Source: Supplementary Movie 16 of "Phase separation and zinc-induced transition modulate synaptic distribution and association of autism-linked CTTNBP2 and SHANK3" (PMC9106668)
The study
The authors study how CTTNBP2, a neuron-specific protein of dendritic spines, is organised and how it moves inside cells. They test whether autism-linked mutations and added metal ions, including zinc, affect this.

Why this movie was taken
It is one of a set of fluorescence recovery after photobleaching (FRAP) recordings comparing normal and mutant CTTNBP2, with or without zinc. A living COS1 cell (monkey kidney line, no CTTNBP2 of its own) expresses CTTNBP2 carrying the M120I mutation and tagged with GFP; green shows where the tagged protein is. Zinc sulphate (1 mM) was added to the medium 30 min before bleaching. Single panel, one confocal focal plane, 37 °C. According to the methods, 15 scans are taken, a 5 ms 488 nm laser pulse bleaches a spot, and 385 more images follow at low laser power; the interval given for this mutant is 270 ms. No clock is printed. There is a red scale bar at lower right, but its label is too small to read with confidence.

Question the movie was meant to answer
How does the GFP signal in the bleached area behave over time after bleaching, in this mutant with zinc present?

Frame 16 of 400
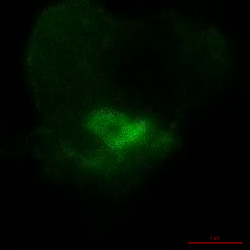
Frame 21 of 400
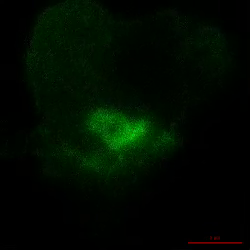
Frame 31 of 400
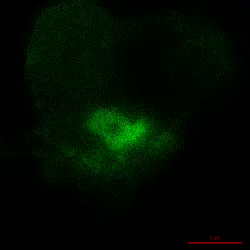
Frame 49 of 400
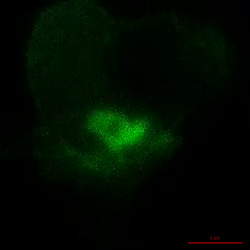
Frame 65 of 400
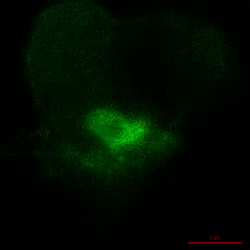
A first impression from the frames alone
The bleached spot hardly fills relative to the protein around it for about 104 s. Seen: the pulse cuts the spot to about 44% of its pre-bleach signal. It reaches about 55% within 10-13 s and stays near 56% to the end, without lasting widening. Relative to the protein around it, the spot goes only from about 63% to 66%. Established: freely diffusing protein crosses so small a spot within seconds. Inference: most mutant copies are held by several contacts at once in a gel-like network or on a scaffold, and the raw curve overstates exchange. In the zinc-free M120I recording the spot becomes level with its surroundings, so zinc is a likely cause, but that compares one cell with one cell.

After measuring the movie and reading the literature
Zinc freezes a bleached hole in mutant CTTNBP2
In one zinc-treated cell, a hole bleached into a clump of an autism-linked mutant protein stays open for over 100 seconds while the whole clump brightens slightly; the paper already reports that zinc immobilises this mutant.

First, what could not be tested: no same-cell zinc addition, chelation, whole-body bleach, fixed-cell control or second M120I+Zn movie is available. This movie shows immobility, not its cause.

In this one zinc-treated M120I cell the bleached spot does stay dark. It falls to 0.44 of its earlier brightness and ends at 0.56; relative to the body around it, it moves only from 0.635 to 0.673, with no significant slope after 13 s and no widening. Drift, saturation and repeated frames are excluded, and an injected 10% refill would have shown.

The other movies agree in direction. All 3 of 3 zinc-free cells fill their pit: M120I to 0.98 of its surroundings, two wild types to 0.91 and 0.97. All 3 of 3 zinc cells still have a pit at the end, but only two are nearly frozen; D570Y with zinc climbs from 0.51 to 0.66 and is still rising. Each condition is one cell. The replicates are in the paper: Fig. 3c shows M120I immobile fraction rising from about 30% to about 70% with zinc, with wide scatter, and images of what appears to be this cell. The finding is therefore published, as is the gel explanation.

The only addition is where the small recovery occurs. In M120I+Zn, 0.08-0.13 of pre-bleach signal returns in every ring from pit to edge, and the late profile parallels the early one (slope 0.98, interval 0.93-1.03 at 10-40 s). WT+Zn gives 1.09 and D570Y+Zn 0.93, against 0.21, 0.55 and 0.43 in the zinc-free cells. Against a simple body-wide gain: the centre lags its surroundings in M120I+Zn and WT+Zn, and D570Y+Zn falls to 0.73 by 104-160 s. So the pattern holds over 100 s in 2 of 3 zinc cells.

The source of that gain is inferred. It may be exchange with protein outside the bleached volume, or GFP photoswitching, which gives 6.5-16% false recovery in immobile histone (PMC4169462). The WT+Zn centre regains only 0.03, which makes photoswitching the likelier minor part. The reader's claim that the raw curve overstates exchange is thus open: the neighbouring protein is itself bleached, so local division can also hide exchange, and 12-55% mobile copies would fit. Nor can a partial bleach tell a gel from an immobile scaffold (PMC9758202).

Verdict: observation confirmed, zinc link supported by the paper's replicates, mechanism untested, main result already in print.

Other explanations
1) GFP photoswitching produces the small gain (about 25% as main source). For: whole-nucleus-bleached H2B-GFP regains 6.5-16% with no influx possible, covering the gain here; the Methods passage corrects only with background and an unbleached reference. Against: WT+Zn, first-frame depth 0.455 against 0.431, gains only 0.03 at its centre over the same window, though outer rings there gain 0.06-0.09. Not tested directly. Does not undo the persistent pit. 2) 'Raw curve overstates exchange' (about 35%): true if rival 1 holds; but the neighbouring protein is itself bleached to 0.70 and recovers, so dividing by it hides real exchange. Raw 18-20%, local 9%. 3) Immobile scaffold or binding-site cluster instead of a gel: partial FRAP cannot separate these; cannot tell. 4) Drift, saturation, repeats or compression hiding a refill (under 3%): excluded in Movie 16, same pipeline sees filling in 3 of 3 zinc-free cells, injected 10% refill visible. 5) Body size or expression rather than zinc (about 8%): body radius 22.5 against 21.8 px in M120I without zinc; expression was not measured comparably.

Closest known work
PMC9106668 (source; opened in passages and figures): same cell and same conclusion, with replicates; lacks the radial profile. PMC4169462 (opened in passages): GFP photoswitching gives 6.5-16% false recovery in immobile histone; same size of effect, different protein and geometry. PMC9758202 (opened in passages): partial FRAP cannot tell phase separation from clustered binding sites, spatial half-bleach analysis can; other proteins, no zinc. PMC7654188 and PMC4856407: abstracts only; M120I and spine defects, and zinc stabilising Shank3. Left as new: only the spatial pattern of the residual gain in these zinc cells.

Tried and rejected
A flat gain in all zinc cells: rejected, D570Y+Zn slope falls from 0.97 (4-10 s) to 0.93, 0.85 and 0.73 (104-160 s) as its pit fills. Near-zero internal movement in all zinc cells: rejected for the same reason; WT+Zn also creeps up slightly, +0.019 per 100 s, interval 0.013-0.024. A strictly uniform gain: the centre lags in M120I+Zn and in WT+Zn (0.032 against 0.06-0.09); spot tau is longer than far tau in all three zinc cells. Late profile slopes of zinc-free cells 14 and 8 (50 s on) were not relied on because those bodies move and a check is unregistered; 10-40 s used. Photoswitching as sole cause: unlikely, not excluded. A single mobile-fraction number: not identifiable (12-55%). Gaussian fits in Movie 15 after 4 s and the spot/near exponential in Movie 9 failed.

